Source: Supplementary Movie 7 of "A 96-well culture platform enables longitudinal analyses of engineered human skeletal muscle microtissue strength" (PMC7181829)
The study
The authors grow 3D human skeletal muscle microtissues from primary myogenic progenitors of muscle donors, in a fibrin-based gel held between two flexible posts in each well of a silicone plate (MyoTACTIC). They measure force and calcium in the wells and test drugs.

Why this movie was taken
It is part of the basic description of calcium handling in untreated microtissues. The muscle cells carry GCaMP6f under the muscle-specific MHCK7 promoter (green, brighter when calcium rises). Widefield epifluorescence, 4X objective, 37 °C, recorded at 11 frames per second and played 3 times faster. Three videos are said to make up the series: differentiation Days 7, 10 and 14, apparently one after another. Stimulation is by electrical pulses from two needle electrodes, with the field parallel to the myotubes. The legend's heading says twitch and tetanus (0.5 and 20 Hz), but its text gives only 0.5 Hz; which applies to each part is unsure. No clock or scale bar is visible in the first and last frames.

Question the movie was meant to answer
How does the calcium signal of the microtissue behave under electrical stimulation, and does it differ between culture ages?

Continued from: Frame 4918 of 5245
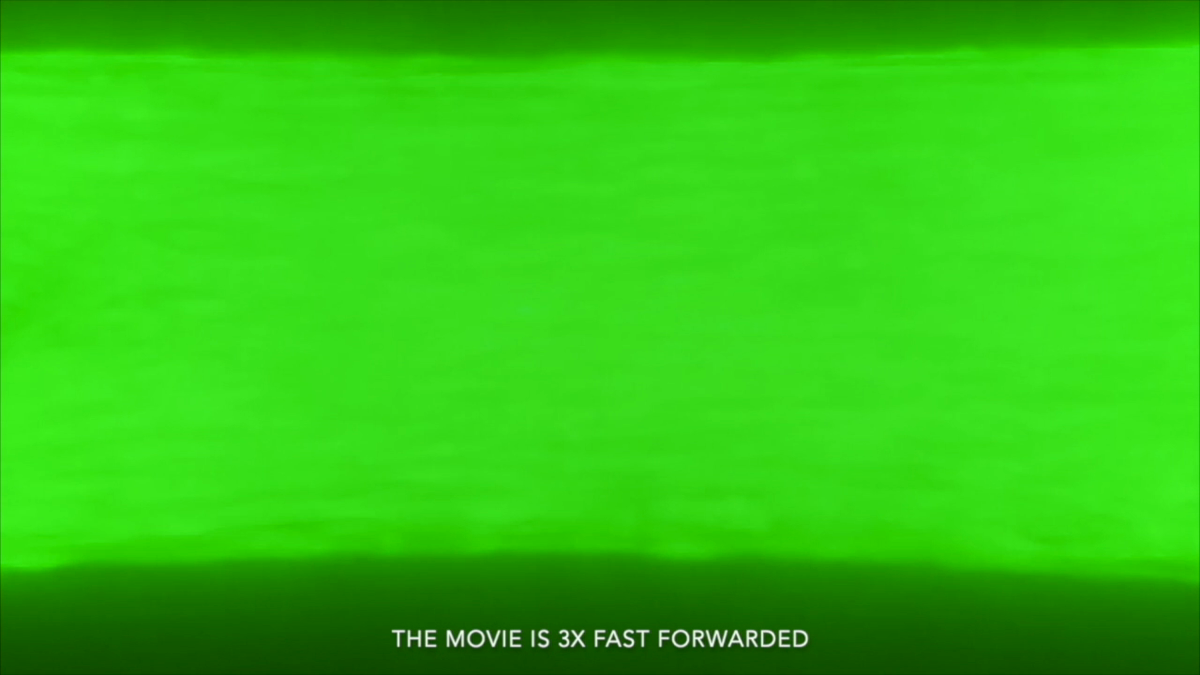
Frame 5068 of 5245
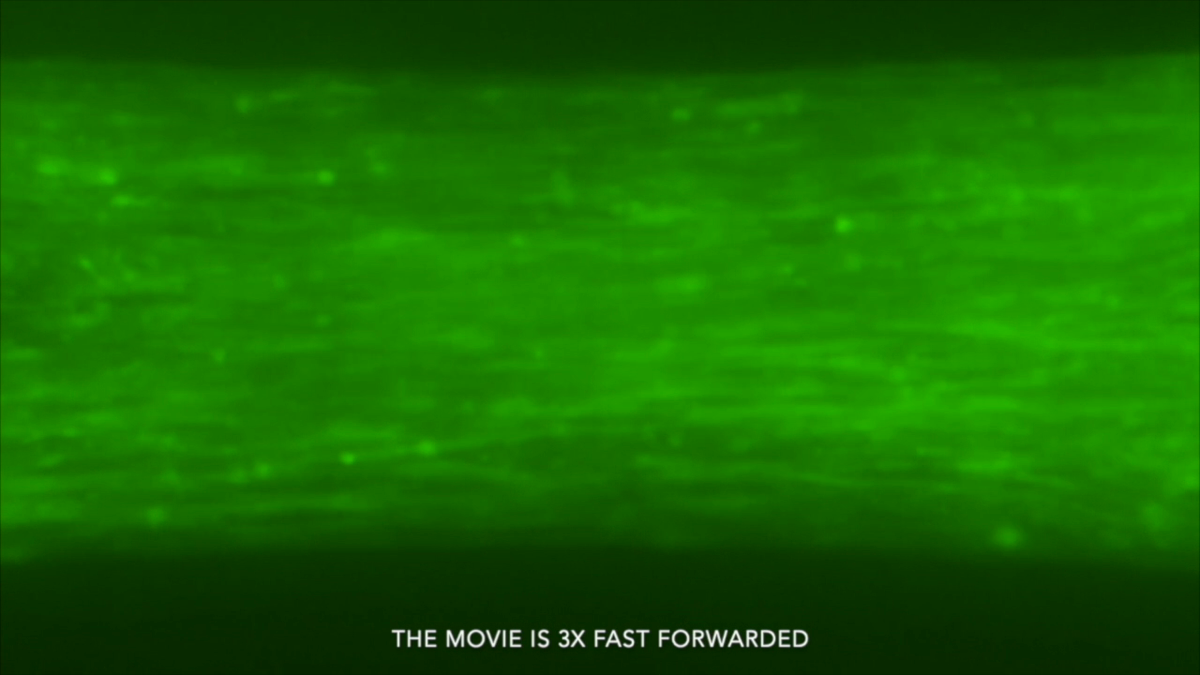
The Day 14 myotubes hold their fourth calcium release, then clear it together, so two-week fibres still repeat a full release. GCaMP6f stays raised for about 3.6 s, drops to an intermediate level and then fades to the same raised rest, about 40% above the starting level. The intermediate view shows individual fibres at different levels, with dim patches near one end while mid-band stays brighter. SERCA uptake probably differs between myotubes, though reporter content and depth could also contribute.

The tissue lengthens by almost 4% as calcium falls, at least as much as after the first train, so contraction has not weakened.

No long myotube clearly fires alone during recovery, but small cells do: one round cell is bright, dims and brightens again, another near the end of the view flashes once, and one at the edge brightens late. A few round cells stay lit throughout, suggesting sustained calcium or high reporter content.

All three recordings therefore show repeatable, fused tissue-wide release and recovery. Signal near the ceiling and unknown exposure prevent ranking their calcium, but the movement does separate them: shortening is a few tenths of a percent at Day 7, just under 1% at Day 10 and over 3% here.

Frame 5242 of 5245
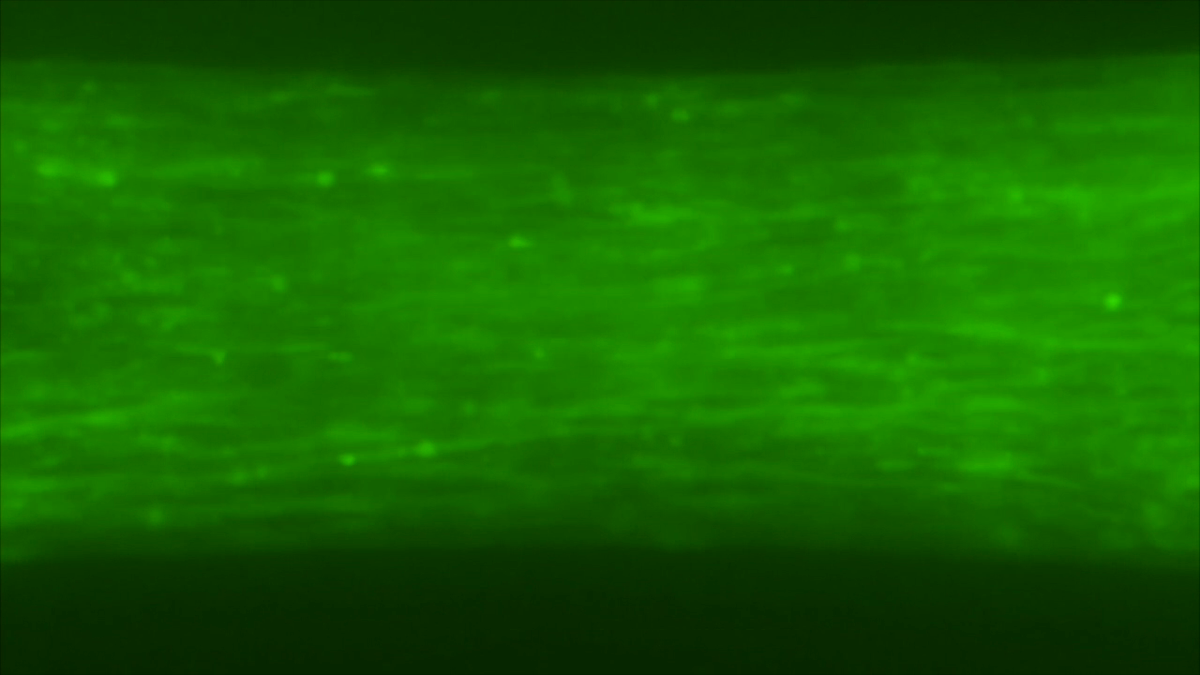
The Day 14 myotubes complete a fifth tissue-wide calcium release and clear most of it, matching the five trains at Days 7 and 10. GCaMP6f rises to near-uniform brightness, stays raised for about 3.2 s, drops most of the way in about half a second and then fades more slowly until single fibres are distinct. The tissue lengthens by nearly 4% as calcium falls, as much as after the first train, so stores refill and contraction shows no fatigue, in contrast to Day 7.

Recovery is still incomplete at the end of the recording. Calcium is drifting down but remains about 30% above its starting level on this display, and the fibres are still almost 2% shorter than before stimulation. Slow uptake, continued calcium entry or leak could sustain this; the gel may also recoil slowly.

One round cell flashes during recovery, dims and is bright again now, while another fades and a third brightens late, so small cells remain spontaneously active. Tissue-wide release recurs at all three ages; saturation and unknown exposure prevent ranking its amplitude, but the greater shortening here points to a functionally more mature tissue.

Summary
Human myotubes at Days 7, 10 and 14 receive five 20 Hz trains each, as the title cards state; earlier in the film each age receives 0.5 Hz twitches. Field pulses depolarise the aligned myotubes, RyR1 probably releases sarcoplasmic reticulum calcium, and SERCA returns it. Trains occur at about frames 2480–3060 (Day 7), 3380–4090 (Day 10) and 4400–5140 (Day 14).

The twitches recur every 38–39 frames, so 2 s is about 39 frames. On that clock each tetanic rise lasts 3.2–4.2 s with no 2-s dip, and trains start 6–10 s apart, possibly by hand. Calcium rises within about a second, falls mostly within 1–2.5 s, then leaves a slow tail. Purified GCaMP6f unbinds calcium in roughly 70 ms at 37 °C [PMC5138832], so the tail probably reflects calcium.

The tissue contracts with each train: fibres shorten by 0.2–0.4% at Day 7, 0.7–1.0% at Day 10 and 3.3–3.8% at Day 14. Between trains single fibres and round cells release calcium independently.

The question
Largely yes. At 20 Hz, calcium rises in a fused, tissue-wide plateau at every age; at 0.5 Hz it pulses once per stimulus and does not reach rest between pulses. Tetanic peaks exceed twitch peaks at Days 7 and 10; at Day 14 both are near the ceiling.

The ages differ most clearly in contraction, which grows about tenfold from Day 7 to Day 14. Displayed calcium peaks also rise (199, 217, 225), but so does the first resting level (74, 80, 95), and the peak scale is compressed, so relative amplitude cannot be ranked here. In comparable human myobundles, calcium amplitude and force both increase with culture time [PMC4337710]. The paper's post-deflection movie agrees in order: its posts barely move at Day 7 and move far more at Day 14, though framing differs. Day 7 also weakens: its peak falls at every train and its shortening roughly halves. Days 10 and 14 show no consistent loss of shortening. One tissue per age limits all of this.

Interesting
1. Resting calcium does not recover between trains. It settles about 20% above its starting brightness at Day 7, and about 45% and 40% above at Days 10 and 14. At Day 14 the fibres also stay nearly 2% shorter. Residual calcium may hold tension, through slow SERCA uptake, leak or store-operated entry. Confidence in the rise is high, in the cause low: another Day 14 tissue, given d-tubocurarine, rises only about 5%. Record longer rests, and block SERCA, RyR1 or Orai1.

2. Calcium already fills the Day 7 tissue, yet it hardly shortens, so maturation may lie downstream of release, in sarcomeres and force transmission. Human iPSC myocytes likewise contract weakly at one week despite good transients [PMC5756430]. Confidence is moderate, because stiffness, post loading and tissue width may differ. Measure force against calibrated calcium, with sarcomere staining at each age.

3. Round cells and long fibres flash out of step before stimulation, and less at Day 14 than at Days 7 and 10. After trains, flicker roughly doubles or triples at Days 10 and 14. The round cells may be unfused myocytes; in mouse cells, RyR-dependent CaMKII activation, mainly in myotubes, drives their fusion with myoblasts [PMC8693863]. The flashing is clear, its identity and purpose are guesses. Track the cells with nuclear and viability markers, and compare unstimulated tissue.

